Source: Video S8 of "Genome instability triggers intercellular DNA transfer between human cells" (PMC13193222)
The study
The authors induce genome instability in cultured human cells, which can leave nuclear DNA in the cytoplasm (for example in micronuclei), and use live imaging of labelled chromatin to ask whether this affects neighbouring cells.

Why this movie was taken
It combines two unrelated epithelial cell types. hTERT-immortalised retinal pigment epithelial cells (RPE-1) express H2B-GFP (green chromatin); hTERT-immortalised renal proximal tubule cells (RPTEC, with an shRNA against TP53) express H2B-mCherry (red chromatin). Grey is transmitted light, showing cell outlines. The co-culture is treated with CENP-E and Mps1 inhibitors to cause chromosome segregation errors; no cytochalasin D is used. Single panel; the printed clock runs from 0 to 960 min over 193 frames, about 5 min apart. A scale bar is drawn without a printed length (25 µm in the matching figure, not confirmed for the movie).

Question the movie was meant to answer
Where does chromatin of each colour lie over time relative to the cells of the two types, and does its location change?

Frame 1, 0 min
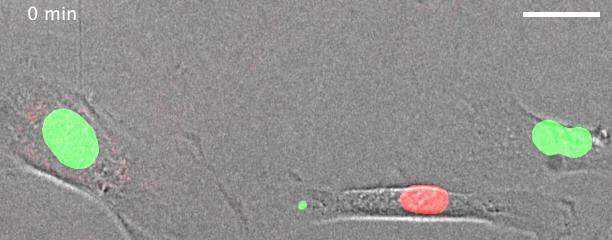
Two unrelated epithelial cell types share this dish, and each marks its chromatin with its own histone: RPE-1 with H2B-GFP, RPTEC with H2B-mCherry. Because H2B is built stably into nucleosomes, the label works as a tag of origin. Normally, the kinesin CENP-E brings chromosomes near the spindle poles to the metaphase plate, and Mps1 keeps the checkpoint on until all are attached. With both inhibited, cells leave mitosis with stranded chromosomes, which often form micronuclei. The experiment asks whether such chromatin stays with the cell that made it.

All the nuclei here are in interphase, with smooth outlines and no condensed chromosomes. One RPE-1 cell has a single oval nucleus; another has a two-lobed nucleus, or two touching nuclei, as a faulty division could leave, though no division has been seen. Between them lies an elongated RPTEC with one H2B-mCherry nucleus. Near this cell's tapering end sits a compact, micronucleus-sized H2B-GFP body, far from either RPE-1 nucleus. It probably came from an RPE-1 cell, but it could lie in a thin RPE-1 extension, outside the cells, or in the RPTEC; the faint borders do not decide. Weak mCherry-channel speckle around the oval RPE-1 nucleus is probably autofluorescent vesicles, not RPTEC chromatin.

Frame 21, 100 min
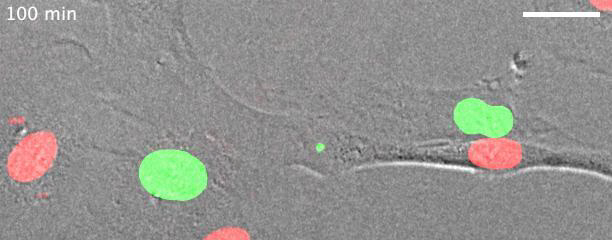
The RPE-1 and RPTEC cells are migrating past one another, and the small H2B-GFP body behaves as though coupled to the RPTEC. For about 35 min the RPTEC nucleus moves away while the body stays at the end of the lengthening rear process. The body then drifts in the same general direction, remaining near that tip as the process broadens and granular cytoplasm reaches close to it. This favours a body inside, or stuck to, the RPTEC, but the oval RPE-1 cell is also closing in, so a thin overlapping lamella remains possible. No transfer is seen.

The oval RPE-1 nucleus rotates and travels about 1.4 scale-bar lengths. The two lobes of the other RPE-1 move as a unit until they abut the RPTEC nucleus, supporting one abnormal cell; their membranes probably slide past each other. More RPTECs enter, one with small mCherry fragments beside its nucleus, perhaps micronuclei. No cell divides in view.

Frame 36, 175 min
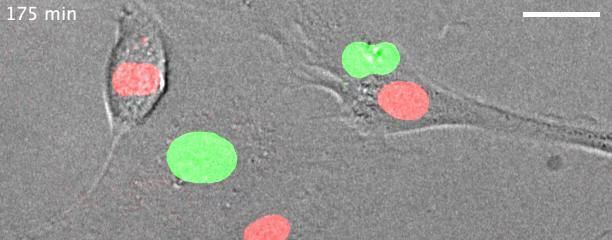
The RPTEC near the H2B-GFP body has reversed polarity: its former rear process broadens into a ruffled front, the nucleus moves back toward it, and the opposite side stretches into a long tail. The body also moves, about 0.8 scale-bar lengths by 160 min, but the nucleus moves farther, so their gap falls from about 2.3 to 1.2 lengths. The body then turns back and the gap narrows to about 0.9 by 170 min. Another RPTEC's tapered end also reaches this spot, so the body's owner remains unclear. By 175 min only a faint point is left in the granular cytoplasm. It may have left focus, dimmed or broken up; uptake is not shown.

The two-lobed RPE-1 nucleus travels with the RPTEC nucleus, more consistent with adherent, overlapping cells than with the free sliding I suggested, though a shared cytoplasm cannot be excluded. It comes within about 0.6 lengths of the body, nearer than the RPTEC nucleus, so an RPE-1 extension is also a serious candidate.

The RPTEC with mCherry fragments retracts and thickens, leaving a thin tail, while its nucleus becomes blocky and textured. It may be entering mitosis, but simple retraction remains possible. The fragments flank the nucleus throughout most of this, and could be micronuclei or fluorescent vesicles.

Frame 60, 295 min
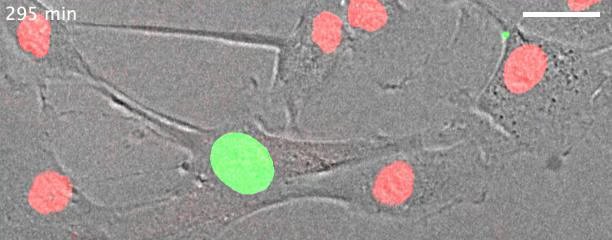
Two RPTECs divide. The thickened one was indeed entering mitosis: its chromosomes are condensed by 180 to 185 min, two H2B-mCherry masses have separated by 190, and by 195 it is a blebbing chain of lobes. The daughters respread, their nuclei irregular at first, and then migrate apart. A second RPTEC shows condensed chromosomes at 255 min, two masses by 265 and a constriction by 270. Passing from condensed to split chromatin in roughly 10 min fits Mps1 inhibition, which shortened human mitosis in other work [PMC2858645]; the uneven nuclei suggest missegregation, though no lagging chromosomes are resolved. The small mCherry dots persist in the cytoplasm through the first division, making fluorescent vesicles more likely than micronuclei.

The H2B-GFP body had not broken up: what is probably the same body brightens again. Until about 265 min it lies between the RPTEC nucleus, about 0.6 to 0.7 scale-bar lengths away, and the two-lobed RPE-1 nucleus, about 0.45 to 0.6 away, so proximity favours neither. From 260 min it sits on a narrow strand leading from the RPE-1 side to the RPTEC edge. The RPE-1 nucleus then leaves view, arguing against shared cytoplasm, and the body keeps close to the RPTEC. RPTEC cytoplasm, surface attachment and an RPE-1 strand all remain possible; no transfer is seen.

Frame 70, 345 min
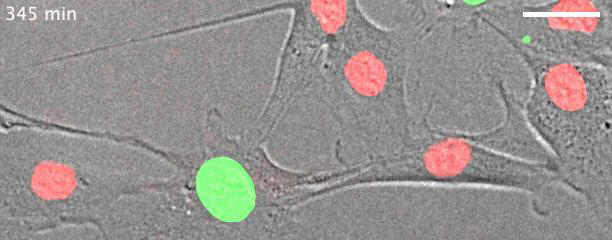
The H2B-GFP body now separates from the granular RPTEC. As that cell's nucleus migrates away, the body first lags at the cell margin, then follows from about 320 min, and the gap grows from about half to 0.8 of a scale-bar length. By 345 min another RPTEC crowds in from above, and an RPE-1 nucleus enters view at the far end of the thin process running past the body. It may be the two-lobed cell returning, since similar refractile granules lie beside it. Either cell could hold the body, so ownership is open; no transfer is visible.

The other cells are reshaping. A spread RPTEC narrows into a spindle as its nucleus moves away from the oval RPE-1, its edge becoming taut and concave, probably from actomyosin tension between adhesions. The two daughters of the 265-min division separate. One daughter of the 190-min division rounds by 310 min, its chromatin brighter and coarser, with long thin processes still anchored toward the oval RPE-1 and beyond, then leaves view. Only two hours after its own division, this is more likely retraction and thickening than a new mitosis. The oval RPE-1 nucleus turns but stays intact.

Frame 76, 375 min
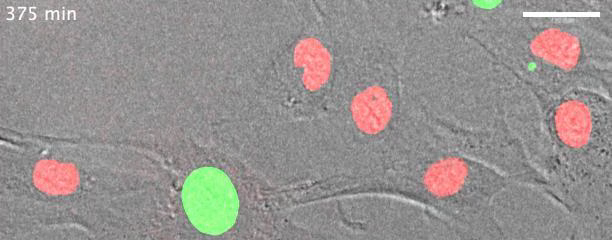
The H2B-GFP body now tracks the RPTEC that crowded in earlier. That cell's nucleus and the body travel the same way, and their gap narrows until the body lies just outside the nuclear margin, while its distance from the granular RPTEC's nucleus grows slightly, to about 0.9 of a scale-bar length. The newcomer is therefore the stronger candidate to hold it. An overlapping RPE-1 lamella or attachment to the cell surface would look similar, and I see no entry event.

A central RPTEC lets go of its long tail: the taut process shortens from 350 min and is gone by 360, leaving a ruffled stub that flattens away. Such quick recoil probably follows adhesion release under actomyosin tension. Its deeply notched nucleus moves deeper into view, together with its neighbour's; the notch might reflect earlier missegregation or pressure from the centrosome region. The spindle-shaped RPTEC also relaxes and spreads, its far end flattening into a lamella. No cell divides.

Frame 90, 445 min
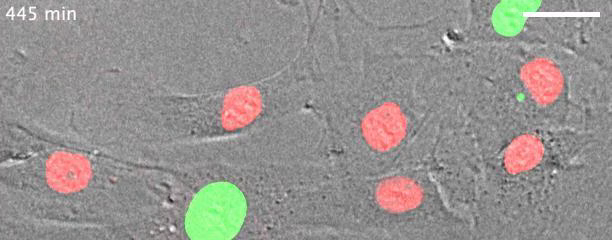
The H2B-GFP body stays with the RPTEC that crowded in, which strengthens that cell's claim to it. Nucleus and body shift together by roughly 0.4 scale-bar lengths; the gap widens slightly until about 410 min, then closes again as the body swings around the nuclear margin. The granular RPTEC slides past below without dragging it, which argues against firm coupling to that cell. The RPE-1 nucleus above comes farther into view and shows a waist, so it is probably the two-lobed cell that lay beside the body earlier. It drifts sideways in the opposite direction to the body after 410 min, but an overlapping RPE-1 lamella, or attachment to the surface, remains possible; no entry is seen.

The RPTEC with the notched nucleus, a daughter of the 265-min division, approaches the oval RPE-1, turns at about 400 min and migrates alongside it, its granular cytoplasm spreading ahead on the notched side between taut edges. The notch disappears between 420 and 435 min, favouring reversible pressure, probably from the centrosome region, over a fixed missegregation defect, although rotation could hide it. No cell divides.

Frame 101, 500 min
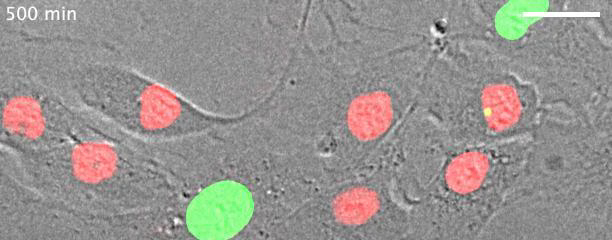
The H2B-GFP body moves into the outline of its candidate host's nucleus, the strongest link yet to that RPTEC. As the cell migrates, its nucleus shifts about 0.6 scale-bar lengths and the body, on the leading side, about 0.5. The nucleus therefore catches up: they touch by about 470 min, partly overlap at 480, and by 500 the body lies inside the outline. The RPE-1 nucleus above barely moves, which weakens the RPE-1 lamella idea. The granular RPTEC moves the same way, but a ridge, probably a cell border, separates it from the body.

Overlap of GFP and mCherry in projection does not show nuclear entry. The host stays in interphase, so the body more likely lies over, under or indenting the nucleus, probably in the perinuclear cytoplasm, although surface attachment remains possible.

Behind the host nucleus, the ruffled cell edge draws closer, consistent with rear retraction. Another RPTEC migrates away from a taut, concave edge, probably under actomyosin tension. No cell divides.

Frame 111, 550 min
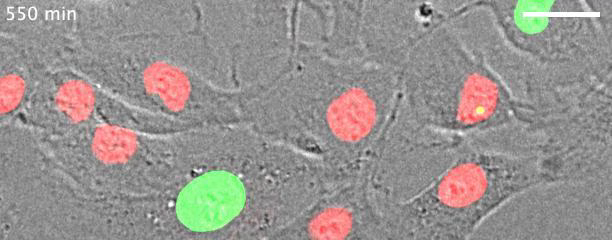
The body stays paired with its candidate RPTEC as the nucleus slides or turns past it. Until 540 min the H2B-GFP body barely moves while that nucleus drifts about 0.2 to 0.3 scale-bar lengths, so the body goes from the leading margin to the trailing lower part of the outline. Its distance from the nuclear centre stays similar until about 540 min, so nuclear rotation carrying an attached or enclosed body fits as well as sliding over a body in the perinuclear cytoplasm. The RPE-1 nucleus above moves the opposite way and the granular RPTEC also draws apart, further weakening their claims, though surface attachment remains possible.

The RPTEC with the taut, concave edge releases it. From about 535 min thin ruffled lamella spreads into the cell-free space and the nucleus follows, becoming indented; probably tension relaxes as protrusion takes over. Behind it, RPTECs crowd forward, one nucleus advancing about 0.7 scale-bar lengths. No cell divides.

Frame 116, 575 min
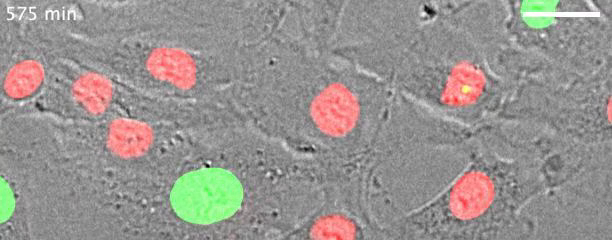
The H2B-GFP body now travels with its candidate RPTEC: over 25 min the body and nucleus both move steadily toward the central RPTEC, by about 0.3 scale-bar lengths. The nearby RPE-1 and granular RPTEC nuclei move other ways, which weakens their claims further. The body also shifts from the rim of the nuclear outline to near its centre, so the simple in-plane nuclear rotation I allowed earlier does not explain it alone. Probably it slides over or under the nucleus, or the nucleus tilts or deforms; its outline does become blockier. Neither depth nor nuclear entry is resolved, and surface attachment remains possible.

The RPTECs behind the spreading lamella keep crowding forward by about 0.2 to 0.3 scale-bar lengths. The bright ridges between them fade as the cells probably flatten. The notch in the leading nucleus grows shallower, suggesting reversible pressure, while a neighbour's nucleus stays flat against a cell border. Another RPE-1 enters at the periphery; no cell divides.

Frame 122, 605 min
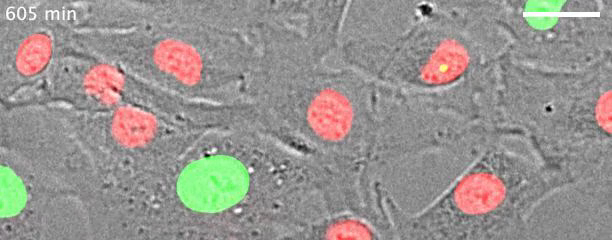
The H2B-GFP body stays coupled to its candidate RPTEC while that nucleus moves and changes shape. Nucleus and body each travel about 0.4 scale-bar lengths away from the granular RPTEC, and the body never strays far from the centre of the nuclear outline, drifting only slightly toward the rear side from 595 min. The nearby RPE-1 nucleus barely moves. Lodging above, below or in a fold of the nucleus therefore fits better than free overlap by another cell, although depth, nuclear entry and surface attachment remain unresolved. From about 595 min the nucleus elongates and becomes concave on one flank, while its opposite side curves along a cell-border ridge, probably because the cytoskeleton or border confines it.

The granular RPTEC's nucleus turns by roughly 90° or more, mostly after 590 min, with little displacement, probably through dynein and microtubule forces; reshaping may contribute. Among the crowded RPTECs, one nucleus becomes deeply indented beside its neighbour, probably by local pressure or envelope folding. No cell divides.

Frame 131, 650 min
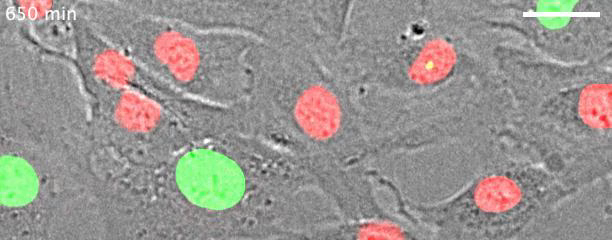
The H2B-GFP body stays coupled to its candidate RPTEC: nucleus and body both drift about 0.2 scale-bar lengths toward the central RPTEC, and the body stays near the middle of the nuclear outline as that nucleus loses its flank concavity. The granular RPTEC moves the other way by a similar distance, its straight edge becoming concave, so it looks still less likely as host. Depth, nuclear entry and surface attachment remain unresolved.

Among the crowded RPTECs, the nuclear indentation lines up with a dark line running between the two neighbouring nuclei and grows shallower by 650 min as the nucleus shifts. That favours local pressure from a cell border or fibre over a fixed defect.

The RPTEC beside them leaves, its nucleus travelling about 0.65 scale-bar lengths, mostly after 620 min. Its border bows away and the smooth area beyond expands. An RPE-1 nucleus advances behind this area, so a thin RPE-1 lamella may be moving in, although retraction exposing bare substrate would look similar. No cell divides.

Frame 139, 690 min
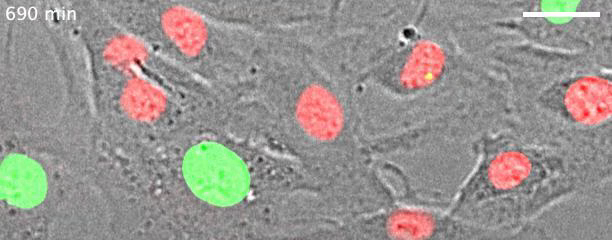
The H2B-GFP body remains within its host RPTEC's nuclear outline but shifts relative to that nucleus. It stays near the centre until about 675 min, then moves to the lower rim while the nucleus drifts the other way and its long axis steepens. Nuclear turning or tilting could carry it there, but so could sliding over or under the nucleus. The host's edge sharpens close to that rim by 685 to 690 min, consistent with retraction. Entry and depth remain unresolved.

The granular RPTEC's nucleus moves about 0.35 scale-bar lengths away from the RPTEC below, while its concave edge straightens into a taut border, probably under actomyosin tension between adhesions.

Among the crowded RPTECs, the cleft between the neighbouring nuclei sharpens again, with H2B-mCherry signal narrowing to a neck beside it. These nuclei belong to separate cells: one entered view alone and was about 1.1 scale-bar lengths from the other at 495 min, and they have since converged to about 0.65. Contact or overlap in projection, with a cell border or fibre indenting one nucleus, therefore explains the neck better than a lobed nucleus, and no bridge was seen while they were apart. No cell divides.

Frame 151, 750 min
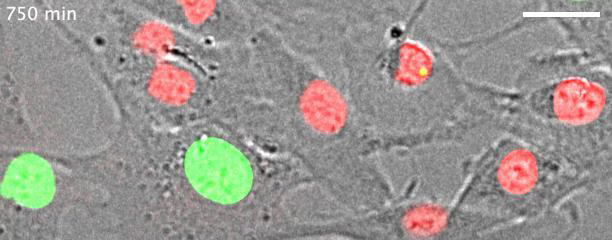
The candidate RPTEC contracts around its nucleus, carrying the H2B-GFP body with it. From 700 to 730 min the body sits at the nuclear rim, in a sharp phase crescent, and parts of its signal lie beyond the H2B-mCherry. By 750 min it is back inside the outline. This excursion favours a body beside, over or under the nucleus rather than enclosed within it, although surface attachment remains possible. The nearby RPE-1 nucleus leaves view without dragging the body, further weakening its claim. The host nucleus becomes smaller, brighter and indented on the side with granular cytoplasm, consistent with retraction and thickening. Early rounding for mitosis is possible, but no condensed chromosomes are resolved.

Among the crowded RPTECs, the two neighbouring nuclei travel about 0.4 scale-bar lengths together at nearly constant spacing, and the neck between them persists while thinning. Because they approached from separate places, this suggests adherent or overlapping cells moving as a pair rather than one divided nucleus. The smooth area behind them expands as their border moves away. No cell divides.

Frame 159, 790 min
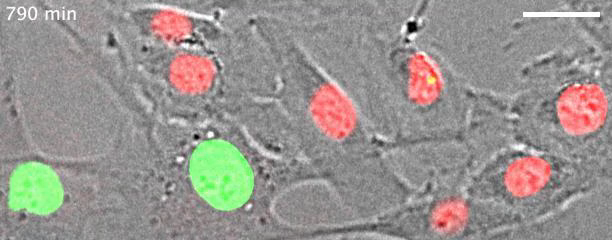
The candidate RPTEC keeps the H2B-GFP body while its nucleus lengthens into a half-moon and drifts about 0.25 scale-bar lengths. The body crosses the nuclear outline, from the lower flank at 755 min to near the middle at 760 to 765 and the upper part of the convex rim by 775, then comes back inside. Moving this far while the nucleus barely turns suggests sliding over or under it. At 785 min the body briefly looks elongated, perhaps deformed, tilted or caught moving. The nucleus shows no condensation, which weakens early mitosis; entry and surface attachment remain unresolved.

Among the crowded RPTECs, the H2B-mCherry neck fades, and a clear gap separates the nuclei by 790 min while their spacing hardly changes. Two overlapping nuclei coming apart in projection fit this best, since they were well separated before they met.

The granular RPTEC's taut border disappears by 765 min, probably through adhesion release, and a curved edge later reforms as the RPTEC below moves closer. No cell divides.

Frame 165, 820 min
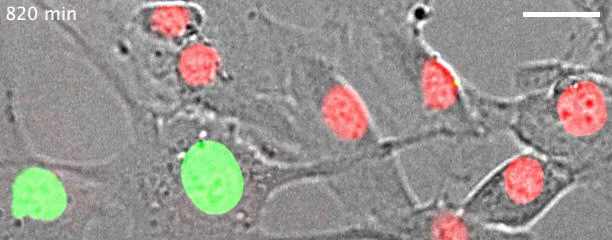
The host RPTEC's nucleus is being pressed against the cell's edge, and the H2B-GFP body reaches that edge first. The nucleus shifts about 0.2 scale-bar lengths toward the smooth, probably cell-free area and the body about 0.35, passing from inside the outline to the rim by 815 min. By 820 min it lies in the narrow strip where the nuclear flank meets the bright, concave border. This second excursion again favours a body beside the nucleus, not enclosed in it. Tension along the border, probably from actomyosin, may be trapping the body there, although a surface-attached body would look similar; no release is seen.

The granular RPTEC, beside which the body lay at the start, narrows between bright, straight edges and its cytoplasm darkens, consistent with contraction and thickening. Its nucleus turns or reshapes, mainly at 810 to 815 min, while the nucleus of the RPTEC below draws away. This could be early mitotic rounding, but no condensed chromosomes are resolved yet. No cell divides.

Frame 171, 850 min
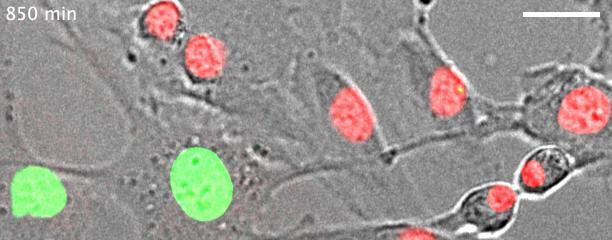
The granular RPTEC divides, so its contraction preceded mitosis. Its round H2B-mCherry nucleus turns smaller and irregular by 825 min, suggesting condensation and probably envelope breakdown. The chromatin then stretches along the cell's long axis by 840 min and becomes a dumbbell at 845. By 850 a furrow pinches the cell into two lobes, each with one mass. CENP-E inhibition alone can hold human cells in mitosis for hours [PMC4673239], so cleavage within about 25 min, with no clear metaphase plate, fits added Mps1 inhibition. The speed alone proves little, because untreated human cells can furrow 22 to 26 min after envelope breakdown [PMC2858645], and 5-min sampling could miss a brief plate. The masses look somewhat unequal and lie close to the furrow rather than far apart, which suggests poor separation; no bridge or lagging chromosome is resolved. Neither half contains visible H2B-GFP.

The H2B-GFP body stays with its host RPTEC. It remains near the border while the nucleus moves toward it, bringing it back inside the outline from about 830 min. This weakens lasting trapping between nucleus and border; no release or transfer is seen.

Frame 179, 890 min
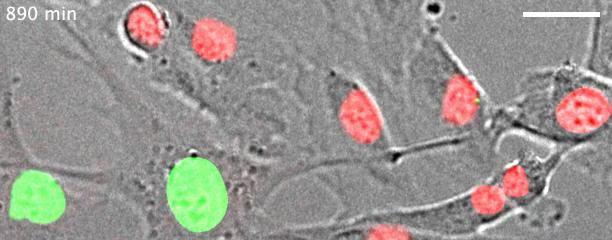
The dividing granular RPTEC leaves mitosis and respreads, but whether its two halves stay separate is uncertain. The constriction persists to about 875 min while the far daughter carries a dark, granular lobe, probably a cortical bleb or unspread cytoplasm. That lobe then collapses into a ruffled, flattening edge by 885 min as rounding is relaxed and adhesion returns. Meanwhile the waist broadens and the two H2B-mCherry masses come closer, from about 0.55 to 0.4 scale-bar lengths, until they nearly touch. Furrow regression into a binucleate cell is possible, as is close apposition of two daughters; no cytoplasmic continuity or chromatin bridge is resolved.

The host RPTEC's nucleus moves about 0.2 scale-bar lengths toward the taut border, and the H2B-GFP body slightly more, reaching the nuclear rim by 875 min and lying at or just beyond it by 890. This third excursion again favours a position beside, over or under the nucleus. The body is also dimmer, at roughly 60% of its brightness around 810 to 830 min, although the nuclear edge stays about as sharp; loss of signal or a depth change of the body are both possible. Surface attachment remains possible, and no release is seen.

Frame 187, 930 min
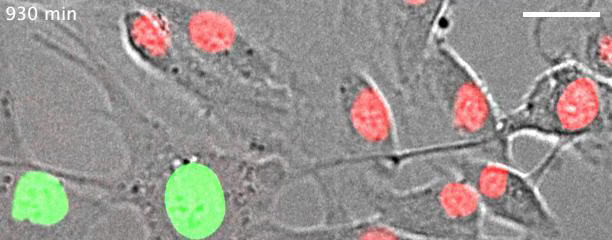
The newly divided RPTEC now looks like two separate daughters, so the furrow regression I allowed earlier is less likely. Their nuclei stay in contact until about 915 min. A bright border then extends between them, and by 930 min it occupies a clear gap as the nuclear spacing widens from about 0.4 to 0.5 scale-bar lengths. The far daughter's ruffles smooth into a taut, angular edge, consistent with renewed adhesion and tension after mitosis, while the nearer nucleus enlarges slightly, probably through chromatin decompaction. A thin bridge could still be hidden.

The H2B-GFP body leaves its host's nuclear outline, lying outside it by 905 min and within the bright, beaded border by about 915. This outward move argues further against enclosure in the nucleus and fits lodging in peripheral cytoplasm or on the surface. Its signal keeps falling and is barely above background by about 920 to 930 min. The bright edge masks some of it, but the fading began while the body still overlapped the nucleus, so masking alone does not explain it. A change of depth or real loss of GFP signal could contribute; neither degradation nor transfer is shown.

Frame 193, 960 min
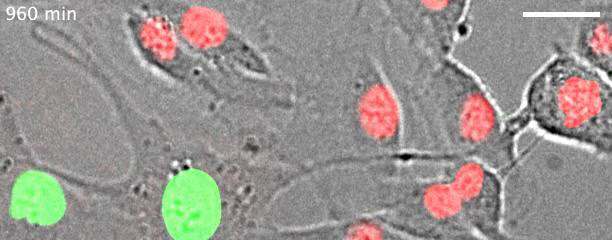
The two daughters of the recent RPTEC division come back together, so my preference for two cleanly separated cells was too firm. The far daughter's pointed edge lets go, ruffles at about 945 min and pulls taut, while its nucleus moves back toward its sister. The border between them fades, and by 955 min the H2B-mCherry masses touch or overlap, their spacing down from about 0.5 to 0.4 scale-bar lengths. Overlapping daughters or late furrow regression would both fit; a chromatin bridge is not resolved.

An RPTEC across the narrow junction from the host probably enters mitosis. It draws in and darkens, and its smooth oval nucleus becomes ragged and coarsely clumped from 955 min, suggesting chromosome condensation and perhaps envelope breakdown.

At most a faint H2B-GFP trace remains along the host's beaded border. The body was thus followed mainly with one RPTEC, but uptake, nuclear entry and transfer were never seen.

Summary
The movie follows chromatin by origin: H2B-GFP marks RPE-1 chromatin and H2B-mCherry marks RPTEC chromatin while the cells migrate over and past one another. Inhibiting CENP-E and Mps1 should leave chromosomes misplaced and mitosis short. RPTECs divide at about 190, 265 and 850 min. In the first two, condensed chromatin splits within roughly 10 min; the last cell, the granular RPTEC beside which the H2B-GFP body began, cleaves within about 25 min of condensation. Another RPTEC probably enters mitosis by 955 min. The RPE-1 cells in view are not seen to divide.

A micronucleus-sized H2B-GFP body starts beside the granular RPTEC's tapering end, away from both RPE-1 nuclei (0 min). From about 170 to 265 min it lies between that cell and the two-lobed RPE-1 nucleus, then on a narrow strand between them, and it separates from the granular RPTEC at about 320 to 345 min. From 375 min it tracks a second RPTEC, overlaps its nucleus from 480 min and moves with it for hours, repeatedly reaching the nuclear rim. It dims from about 840 min, reaches the bright cell border at about 905 to 915 min and is barely above background after 930 min. Throughout, migration, border tension and crowding reshape the RPTECs and their nuclei.

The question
Partly answered. Nearly all chromatin stays with its own cell type: large H2B-GFP nuclei remain in RPE-1 cells, and no H2B-mCherry chromatin is convincingly seen in one. The exception is the small H2B-GFP body, whose location does change: beside one RPTEC (0 min), just outside another's nucleus (375), within that nuclear outline (605, 790), then at the border (905 to 915). Sustained co-movement makes residence in or on the second RPTEC likely. The body is present from the start, so neither its release from an RPE-1 cell nor its uptake is shown. Projection cannot separate cytoplasm from surface attachment, and nuclear entry is unsupported.

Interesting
1. The H2B-GFP body changes its RPTEC partner at about 345 to 375 min, after lying on a thin strand near what is probably the same two-lobed RPE-1 cell. It could have been carried in an RPE-1 strand, been surface-bound cargo taken up late, or been near the second cell's thin margin all along. In another movie of this study, with a membrane label, a small H2B-GFP body lies along a thin membrane strand between cells, which makes the strand idea worth testing. The change of association is fairly certain, its mechanism is not. Membrane labels for each cell type, confocal stacks and a pH-sensitive or endolysosomal marker would help.

2. RPTEC nuclei become notched and recover: one notch, in a daughter of the 265-min division, disappears at 420 to 435 min. Reversible pressure from the centrosome region or cell borders is moderately likely, but rotation could hide a fixed defect. Lamin, centrosome and actin markers in 3D, with myosin inhibition, would test this.

3. After the granular RPTEC's division at 850 min, the sister nuclei separate by 930 min, then touch or overlap again by 955 min. This could be late furrow regression, a chromatin bridge or overlapping daughters; my confidence in any one is low. Membrane and midbody labels, photoactivation of a cytoplasmic tracer and longer imaging would distinguish them.

